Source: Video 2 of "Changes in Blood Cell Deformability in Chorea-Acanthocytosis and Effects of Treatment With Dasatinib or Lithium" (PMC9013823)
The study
Chorea-acanthocytosis is a rare inherited neurodegenerative disease (loss of VPS13A) in which some red blood cells are spiky (acanthocytes). The authors use microfluidics to examine blood cells from five patients and healthy donors, and from the patients during dasatinib or lithium treatment.

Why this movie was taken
It is an example from the low-shear shape analysis (about 0.1-3 Pa), in which cells flow through a channel about 5 mm long with a 10 x 10 µm cross-section and are filmed over the last 435 µm. Cells were sorted by eye by outline (normal-looking normocytes or acanthocytes with thorn-like protrusions) and by shape in flow. By file order this cell is a normocyte; the donor and treatment are not stated. Greyscale transmitted-light image, with no fluorescent marker visible. Top strip: the filmed stretch of channel (bar 20 µm). Below: an enlarged view of the cell (bar 10 µm). The printed clock runs from 0 to 2710 ms, about 10 ms per distinct frame; frames appear to be duplicated in the file.

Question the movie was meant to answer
What shape and orientation does this cell have as it travels along the channel, and do they change?

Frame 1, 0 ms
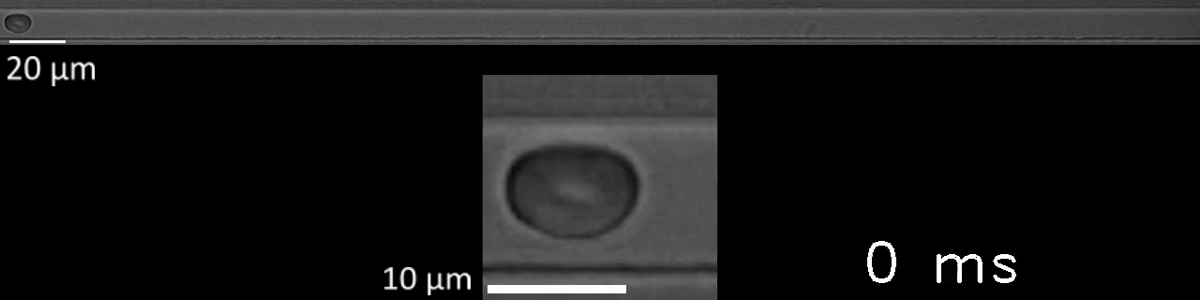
The system is a single human red cell being carried by the suspending fluid through a channel barely wider than itself. The cell has no nucleus: it is a bag of haemoglobin solution enclosed by a lipid bilayer, which is anchored to an elastic spectrin-actin network. Its excess membrane area lets it bend and shear at nearly constant area and volume, as it must in capillaries. In other work, confined red cells adopt croissant (parachute) or slipper shapes, or tumble and rotate, depending on speed, confinement, starting position and mechanics (PMC10994673). VPS13A transfers lipids between membranes, and its loss is associated with altered red-cell membrane organisation (PMC11983514), so shape in flow is a readout of mechanics. This donor is unknown, however.

At the start, the cell has a smooth outline without thorns, fitting a normocyte. It is elongated along the channel, roughly 9-10 µm by 6.5-7 µm, and lies near the midline with about 2 µm of fluid on either side. The upper edge is flatter than the lower, so the cell is not symmetric about the flow axis. A faint, slightly oblique pale streak probably marks the thin central dimple, seen with the disc tilted or mildly deformed. One projection cannot separate tilt from stretch, and whether this posture is stable remains to be seen.

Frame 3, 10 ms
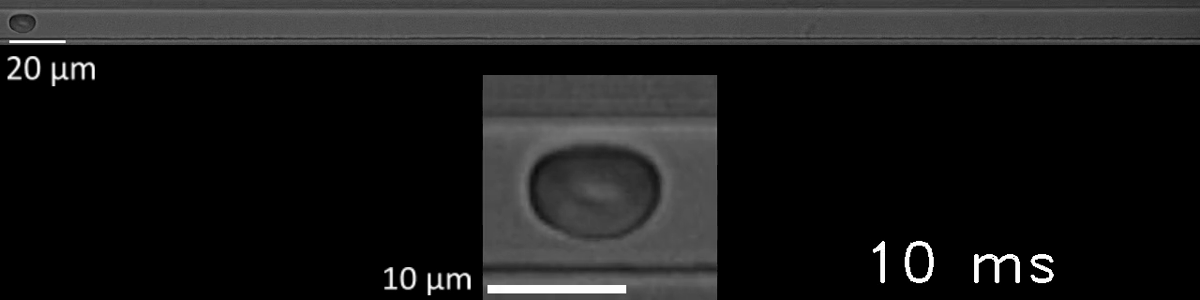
The red cell is being carried passively along the channel without visibly changing shape or turning. It advances about 1.6-1.7 µm in 10 ms, roughly 0.16 mm/s, with about half of that by 5 ms, so its motion looks steady. At this size and speed viscosity dominates and inertia is negligible: fluid drag moves the cell, while the fluid layers beside the walls shear its membrane. If the medium is close to water in viscosity, that speed probably puts the wall stress near the low end of the study's range, around 0.1 Pa.

The cell keeps its flatter upper side, smooth rim, oblique central streak and distance from the walls. This does not yet show a stable posture, because it has travelled less than a fifth of its own length. In other work, red cells recover their shape over about 100 ms, so slow tumbling, rolling or membrane circulation could still be missed here.

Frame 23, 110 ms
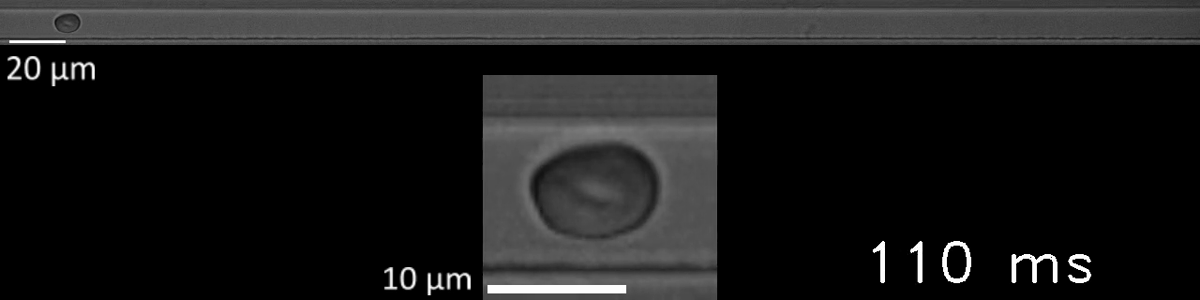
The red cell is slowly changing its posture while the fluid carries it along steadily, so its starting outline was not a fixed one. It travels about 16 µm in 100 ms, still roughly 0.16 mm/s. From about 45 ms its flat upper side gradually begins to slope: the trailing shoulder drops, the leading shoulder rises, and the rear tapers while the front stays blunt. The cell also becomes slightly shorter and taller, about 9 by 7 µm.

Unequal drag on its two sides is probably turning or shearing the cell. The corner at the trailing shoulder begins to creep down around the rim, by about 10°, while the dimple streak keeps its slight slant. The dimple has therefore not turned with the rim in the image, but this does not exclude rotation: a tilted disc that rolls about its own axis carries its rim round while its dimple, on the axle, stays put. Out-of-plane tilt or membrane shear could contribute too, although projected area falls only about 3%. The rim remains smooth, without thorns. The change is too small to distinguish the start of rolling or tumbling from settling into an asymmetric, slipper-like shape.

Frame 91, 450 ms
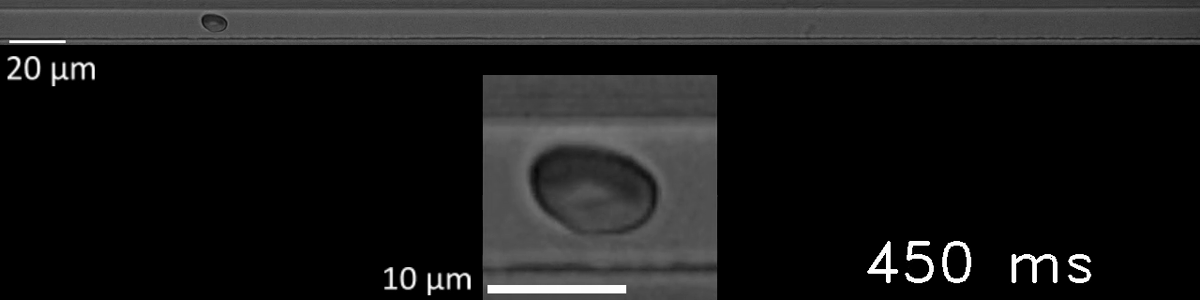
The red cell goes on reorienting as the fluid carries it, which weakens the idea that it was already settling into one slipper-like posture. Its speed stays near 0.15-0.16 mm/s (about 53 µm in 340 ms), so no obvious change in flow drives this. The outline first shortens and rounds to about 8.6 by 7.5 µm by about 300 ms. It then lengthens again to about 9.4 µm, now sloping the opposite way, with the trailing end high and the leading end low. Meanwhile the corner that sat at the trailing shoulder slides down the rear of the cell and underneath it, nearly a quarter turn.

The rim therefore appears to travel rearward over the top and forward underneath, as if the cell rolls like a wheel or its membrane circulates. A corner is a feature of shape, not a membrane mark, so tank-treading cannot be excluded. The long axis never stands upright, and the dimple streak stays near horizontal before becoming a broader pale area nearer the lower side, so an in-plane tumble of a rigid oval does not fit. Projected area falls by about 9%, so the disc is probably tilting away from face-on even while its outline rounds. A rigid circular disc keeps its long axis at any tilt, so the shortening and lengthening suggest that the disc is oval or is being stretched.

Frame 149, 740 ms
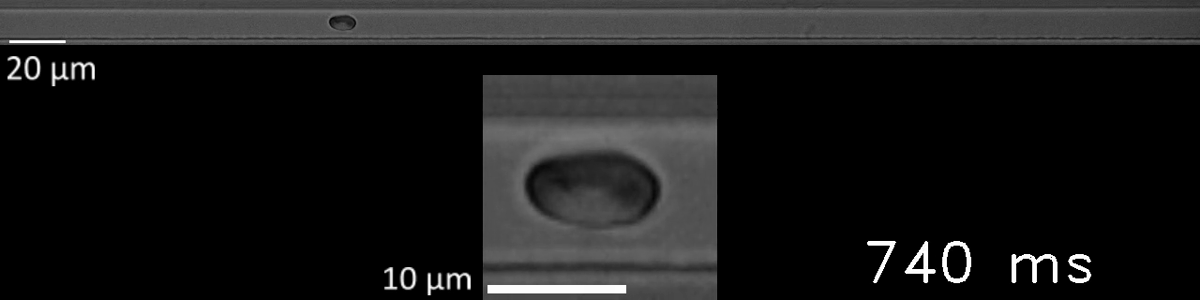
The red cell swings back into line with the flow, continuing to turn in the same sense. Its raised trailing end sinks and its leading end lifts gradually, and by 740 ms the long axis is within a few degrees of the channel. The corner on its lower side moves forward beneath the cell until about 615 ms and then fades. The cell also becomes longer and slimmer, from about 9 by 6.4 to 9.7 by 5.7 µm, while its speed stays near 0.16 mm/s.

This is not yet half a tumble of the oval: the long axis has only rocked to one side of the flow, then to the other, and come back, without passing through upright. The rim corner has nevertheless moved well over a third of the way round since the start, so the cell is probably rolling while its tilt changes. The projected area falls by about 8% and the cell darkens, as expected if the same haemoglobin is now viewed through a greater depth, with the disc more edge-on. Some stretching is also possible. The pale centre, flanked by darker patches, probably marks the dimple between thicker parts of the rim. No thorns appear; repetition would favour a rotating cell over a settled slipper.

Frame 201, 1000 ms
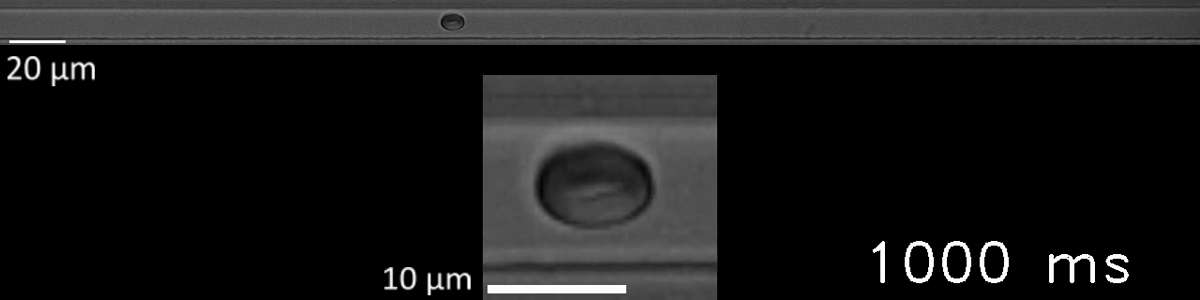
The red cell does not hold the slim, flow-aligned posture it had reached. It starts to round up again, so that posture was transient and a settled slipper now looks less likely. The cell gradually shortens from about 9.8 to 8.6 µm and grows taller, from about 5.7 to 6.3 µm, with most of the shortening done by 955 ms. Its flat upper side becomes domed, leaving a smooth, nearly symmetric oval. Speed stays near 0.15 mm/s, so no change in flow seems to drive this.

This second rounding supports a repeating motion, but the long axis stays close to the flow direction, so a simple in-plane tumble does not explain it. The broad pale centre sharpens into a thin, nearly lengthwise streak, probably the dimple seen from a new angle as the disc rolls or tilts out of plane. Because projected area barely changes, relaxation of an earlier stretch could also contribute. The rim remains free of thorns.

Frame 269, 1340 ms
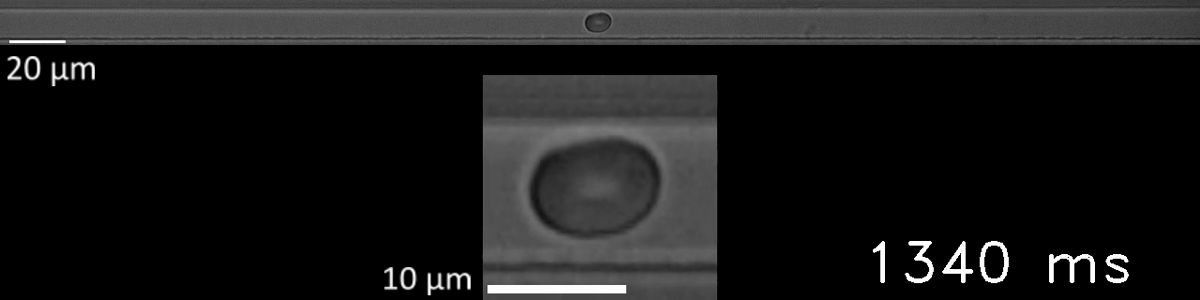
The red cell is turning more of its broad face back toward the viewer, and its posture is coming to resemble the one it had early in the movie. It first lengthens from about 8.5 to 9.7 µm by 1225 ms with little change in height, then grows taller, reaching about 9.5 by 7.2 µm. Its projected area rises by roughly 30%, more than stretching along the flow alone is likely to produce, so out-of-plane rotation of the disc now looks dominant. The sharp streak becoming a broader, central pale patch fits a dimple seen more face-on.

The cell's trailing end is high at 1055-1170 ms, it levels by about 1225 ms, and then its leading end rises. This is the same sense of swing as before, and the flat upper side followed by a tilt recalls 0-110 ms. One approximate return in about 1.2 s favours slow tumbling or rolling over a settled slipper, though some deformation probably contributes. Speed stays near 0.15 mm/s, and no thorns appear.

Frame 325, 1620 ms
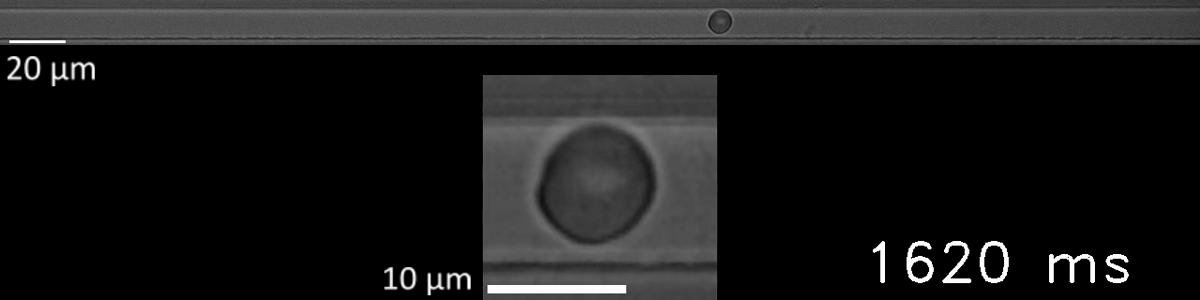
The red cell has turned its broad face almost fully toward the viewer and now presents a nearly circular outline, the roundest so far. With its leading end raised and trailing end low, the cell shortens from about 9.5 to 8.7 µm while growing taller from about 7.2 to 8.6 µm. Projected area rises only about 3% and levels off near 56 µm² by about 1440 ms, and the pale dimple streak spreads into a faint, diffuse centre, so the disc is probably close to face-on for most of this interval.

Tilting therefore explains little of the later rounding. The corner at the trailing shoulder slides round to the rear tip, which fits a cell still rolling in the same sense. An in-plane turn of a rigid oval would have made it tall and narrow, so the cell is probably also relaxing from a stretched form, or its long axis is swinging into depth.

The rounding at 280 ms came about 1.3 s earlier, but the outline was then smaller, about 8.7 by 7.5 µm, and its area was falling. The two roundings are thus not the same view, and the cycle is not exact. The cell nearly spans the channel, with less than 1 µm to the upper wall, yet its speed stays near 0.16 mm/s. Its rim remains free of thorns.

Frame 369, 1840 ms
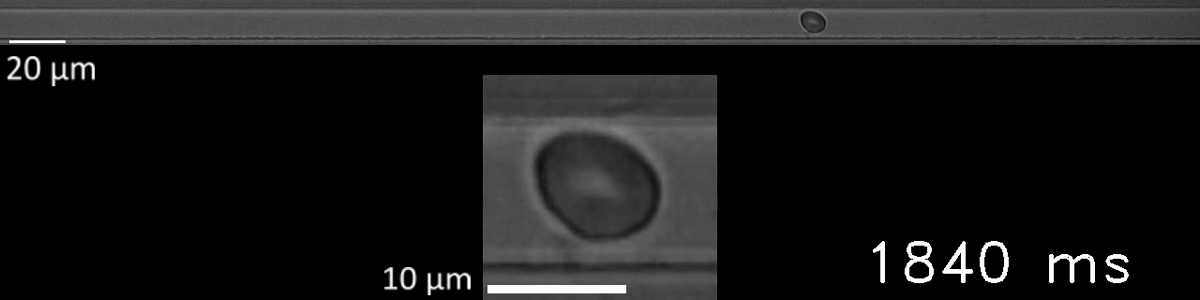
The red cell turns out of its near-circular posture and leans back the other way, continuing to rotate in the same sense. It stays almost round until about 1695 ms, its weak long axis passing through upright at about 1665 ms; then its trailing end rises and its leading end drops, with the slope clear by 1765 ms. The corner that was at the rear tip slides down and under the cell, about 60° in 220 ms. By 1840 ms the cell is an oval roughly 9.5 by 7.3 µm along its own axes, and the diffuse pale centre has narrowed into an oblique streak.

Projected area falls only about 2%, so the disc is still close to face-on and tilt alone cannot turn the circle into an oval. The cell is probably being stretched again as it turns, or its own long axis is coming back into view; the flatter lower trailing side also suggests mild deformation.

The reversed slope and the same descent of a corner occurred at 280-450 ms, about 1.4 s earlier, which strengthens the case for a recurrent roll with wobble. The cell rides about half a micrometre nearer the upper wall, where unequal shear would turn it in the observed sense, so this is a plausible driver. Speed remains about 0.15 mm/s, and the rim is free of thorns.

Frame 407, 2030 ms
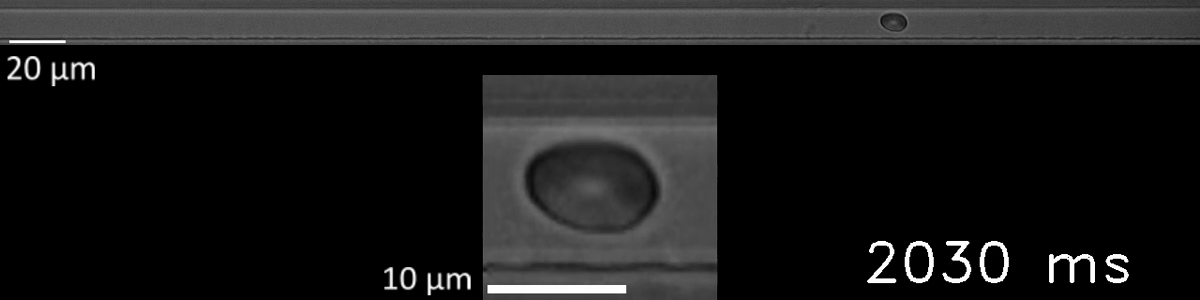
The red cell is swinging back toward alignment with the flow, the next phase of the same slow reorientation. Its raised trailing end sinks and its leading end lifts steadily, so that only a slight slope remains by 2030 ms. Along the channel the cell lengthens from about 9.1 to 9.8 µm, while its height falls from about 7.9 to 6.7 µm. Projected area falls by about 7%, and the oblique pale streak becomes a compact central patch. The disc is therefore probably tilting away from face-on, with modest stretching also likely.

The blunt lower corner does not stay in place: it slides forward along the underside, is sharpest at about 1935 ms, and then softens as it nears the leading end by about 2000 ms. This continues the same rearward-over, forward-under movement of the rim, and its fading fits a compliant membrane or a changing view of the rim rather than a fixed thorn. The realignment at 450-740 ms, with a corner passing forward beneath the cell, ran in the same direction, so this sequence repeats after about 1.4 s and further favours a rolling or tumbling cell over a settled slipper. Speed stays near 0.15 mm/s.

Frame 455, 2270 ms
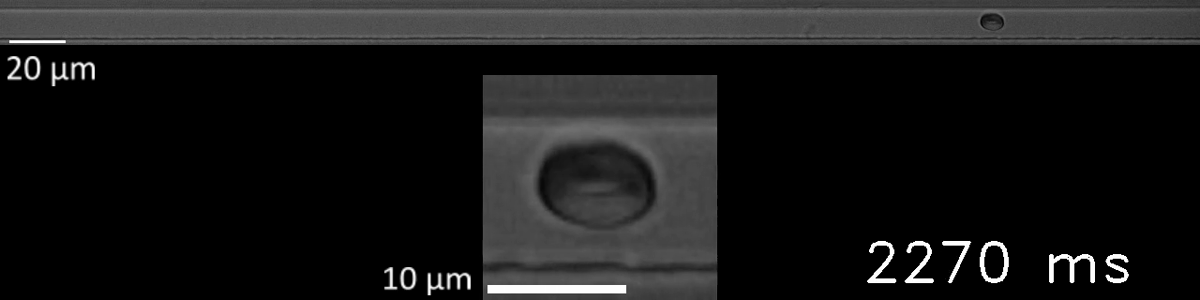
The red cell continues its recurrent reorientation and turns further away from face-on, instead of holding the flow-aligned posture it had reached. It stays long until about 2070 ms, then shortens steadily from about 9.7 to 8.5 µm, while its height slips from about 6.6 to 6.3 µm. With both dimensions falling, simple relaxation of a stretch within the image plane does not fit well. At nearly constant volume, more of the cell must extend along the viewing axis, so out-of-plane tilting or rolling is probably dominant.

The compact pale patch becomes an oblique streak by about 2150 ms, then sharpens and levels by 2230-2270 ms, probably the dimple narrowing as its angle changes. The darker upper half may be thick rim tilted into the light path.

The cell's size and streak closely match those at 1000 ms, about 1.3 s earlier, supporting a repeated, though inexact, cycle over a settled slipper. Speed stays near 0.15 mm/s, and the rim bears no thorns.

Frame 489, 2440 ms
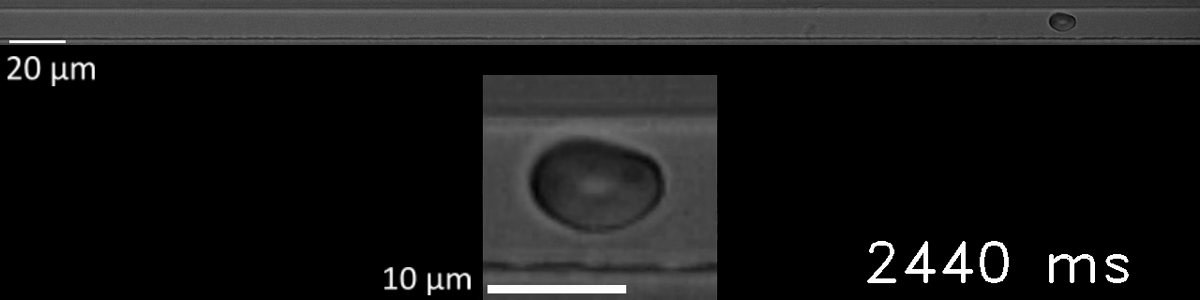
The red cell is tilting its broad face back toward the viewer, re-entering the phase it passed through at about 1000-1225 ms. It lengthens steadily from about 8.5 to 9.7 µm and grows slightly taller, from about 6.3 to 6.7 µm. Stretching along the flow should narrow the cell, so a roughly 20% rise in projected area points mainly to out-of-plane rotation. The sharp dimple streak becomes oblique by about 2325 ms, then a compact central patch by 2385 ms, as expected if the dimple is seen more face-on.

The trailing end rides high and the leading end tapers from about 2325 ms. By 2440 ms the leading shoulder looks blunter and fuller, so the slope is probably starting to level. The same order occurred about 1.2 s earlier, further favouring recurrent tumbling or rolling. The flattened, slightly hollow upper leading side suggests mild bending or the dimple's edge in profile. Speed stays near 0.15 mm/s, and no thorns appear.

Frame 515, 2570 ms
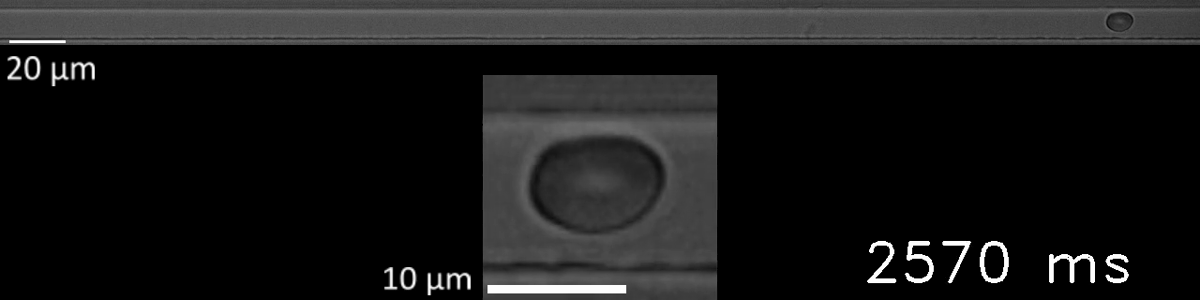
The red cell levels out and begins to tip the other way, entering for the third time an outline like that at 0-110 ms and at about 1225-1340 ms. Its trailing shoulder sinks while its leading shoulder fills and rises. The upper side is flat and nearly level by about 2525 ms, and the leading end is slightly high by 2570 ms. Length holds near 9.8 µm while height grows from about 6.7 to 7.1 µm, projected area rises by nearly a tenth, and the compact pale patch becomes a fainter, slightly oblique streak. The broad face is therefore probably still tilting toward the viewer, as at 1225-1340 ms; at 0-110 ms the area was falling instead, so the first passage was not identical.

Returns of the outline at intervals of about 1.2-1.3 s, or roughly 200 µm of travel, make a recurrent roll or tumble the best reading. The lopsided outline returns with its corners in the same places, and looks much less alike after half that time, so each return is probably about one whole turn rather than half of one. Speed stays near 0.16 mm/s, so the posture changes without an obvious change in flow. The rim remains free of thorns.

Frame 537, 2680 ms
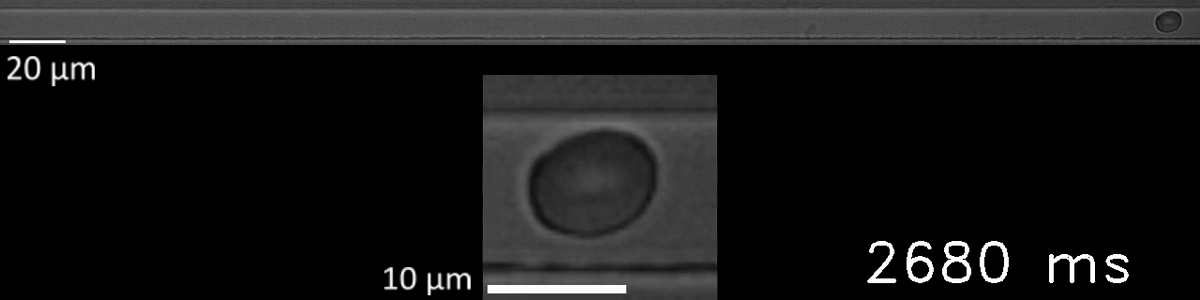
The red cell carries its leading end further up and its trailing end down, entering the rounding phase for a third time instead of settling into one posture. The slope steepens gradually, with no sudden flip, from about 6° to 17°. The cell shortens from about 9.7 to 9.3 µm while its height rises from about 7.0 to 7.8 µm, and the flat trailing part of its upper side becomes a smooth incline. In-plane turning accounts for some of that height, and a further small rise in projected area, about 4%, suggests that the disc is still tilting toward face-on.

The pale streak fades and stays near horizontal, lying slightly above the cell's centre. Its fixed direction is what a disc rolling about its own axis would show, although membrane shear could contribute.

The same slope appeared after about 1340 ms, which further supports a recurrent roll or tumble with wobble over a fixed slipper. The cell is leaving the filmed stretch before this rounding is complete, so a full third cycle cannot be confirmed. Speed stays near 0.16 mm/s, and the rim remains free of thorns.

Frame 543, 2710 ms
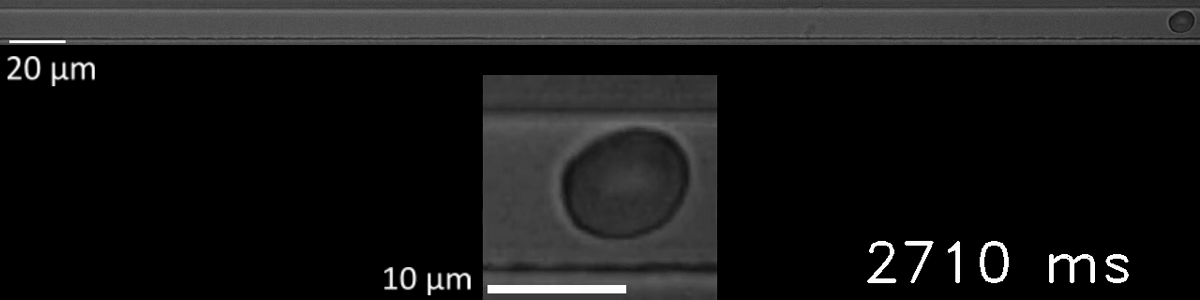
The red cell is still rounding up as it leaves the filmed stretch, so it ends between postures. Over 30 ms its length changes little, at about 9.2-9.4 µm, while its height edges from about 7.8 to 8.1 µm. The leading end stays high, and the pale dimple streak fades into a diffuse centre. This resembles the phase after 1340 ms and fits a disc close to face-on. Speed remains about 0.15 mm/s, and no thorns appear.

The cell therefore holds no single orientation: it cycles inexactly about every 1.2-1.4 s, probably by rolling or tumbling with wobble. If its speed was similar upstream, it had already spent roughly 30 s in the channel, so this is unlikely to be an entry transient. In other work, in more viscous media, red cells under weak shear rotate as elastic solids, tumbling and then rolling, and their membranes tank-tread only at higher stress (PMC8767062). This cell is not quite a rigid circular disc, however: its long axis has varied between about 8.6 and 10 µm, which tilt alone cannot produce, so it is oval or mildly stretched. Rotation thus need not mean an abnormally stiff cell, and one cell of unknown donor cannot show a disease or treatment effect.

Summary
A single red cell, a haemoglobin-filled membrane bag on an elastic spectrin-actin network, is carried passively along a channel little wider than itself. Over 2.7 s it travels about 420 µm at a steady 0.15-0.16 mm/s and never settles. It starts elongated with a flat upper side (0 ms), tilts with its leading end rising (110 ms), rounds up (about 300 ms), slopes the opposite way (450 ms), then slims along the flow (740 ms) and shortens (1000 ms). The sequence repeats inexactly: leading end raised again by 1340 ms, nearly circular at 1620 ms, reversed slope at 1840 ms, shortened at 2270 ms. A third rounding is under way at 2710 ms as it leaves.

The sense of turning does not change. A rim corner at the trailing shoulder slides down the rear and forward beneath the cell twice (0-615 ms and 1340-2000 ms), while the dimple mostly keeps its direction. Unequal shear across the cell is probably rolling it about its own axis, with a changing tilt: projected area falls from about 54 to 42 µm² by 940 ms, recovers to 56 µm² by 1500 ms, dips to 44 µm² at 2255 ms and rises again, and the cell darkens when its area is small. Its long axis also varies between about 8.6 and 10 µm, which tilting a rigid circular disc cannot produce, so the disc is oval or mildly stretched. In other work, in more viscous media, red cells under weak shear tumble or roll as elastic solids and tank-tread only at higher stress (PMC8767062).

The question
The movie answers this largely. The cell has a smooth outline without thorns, as a normocyte should, and keeps a disc-like form; the supplement lists it as an undeformed normocyte. Its orientation clearly changes. It moves between a flow-aligned oval (740 ms), a near-circle (1620 ms) and opposite slopes (450 and 1840 ms; 1340 and 2680 ms), returning every 1.2-1.4 s. It is not a settled slipper or parachute within this stretch. Rolling with wobble fits best, but one projection cannot fully distinguish it from tumbling or membrane circulation. In the companion movie, another undeformed normocyte at the same speed stays mostly face-on and flips through edge-on, about 4 µm wide, roughly every 0.85 s; the present cell never looks thinner than about 5.6 µm. Undeformed cells thus rotate in more than one way. Donor and treatment are unknown, so nothing follows about disease or drug effects.

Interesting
1. The cycles are unequal. At about 300 ms the cell rounds to 8.6 by 7.5 µm while its projected area is falling, and its long axis never stands upright; at 1620-1665 ms it rounds to nearly 8.5 µm across, close to face-on, and its weak long axis passes through upright. The rotation axis may be drifting. Confidence is high for the difference, low for the cause, with barely two cycles seen. Simultaneous side views over a longer path, with a bead on the membrane, would separate rolling, wobble and membrane circulation.

2. Speed stays steady even when the cell comes within 1 µm of the upper wall at 1620 ms. Thin fluid layers and flow through the channel corners may limit drag changes. Confidence is high for the speed, low for the cause. Tracer particles and simulations could test it.

3. The cell's centre shifts from about 0.2 to 0.6 µm above the midline along the movie. The companion normocyte shifts the same way by a similar amount, so a slightly skewed image or channel is a likelier cause than migration. Confidence in migration is low. Tracking many cells against both walls would test it.

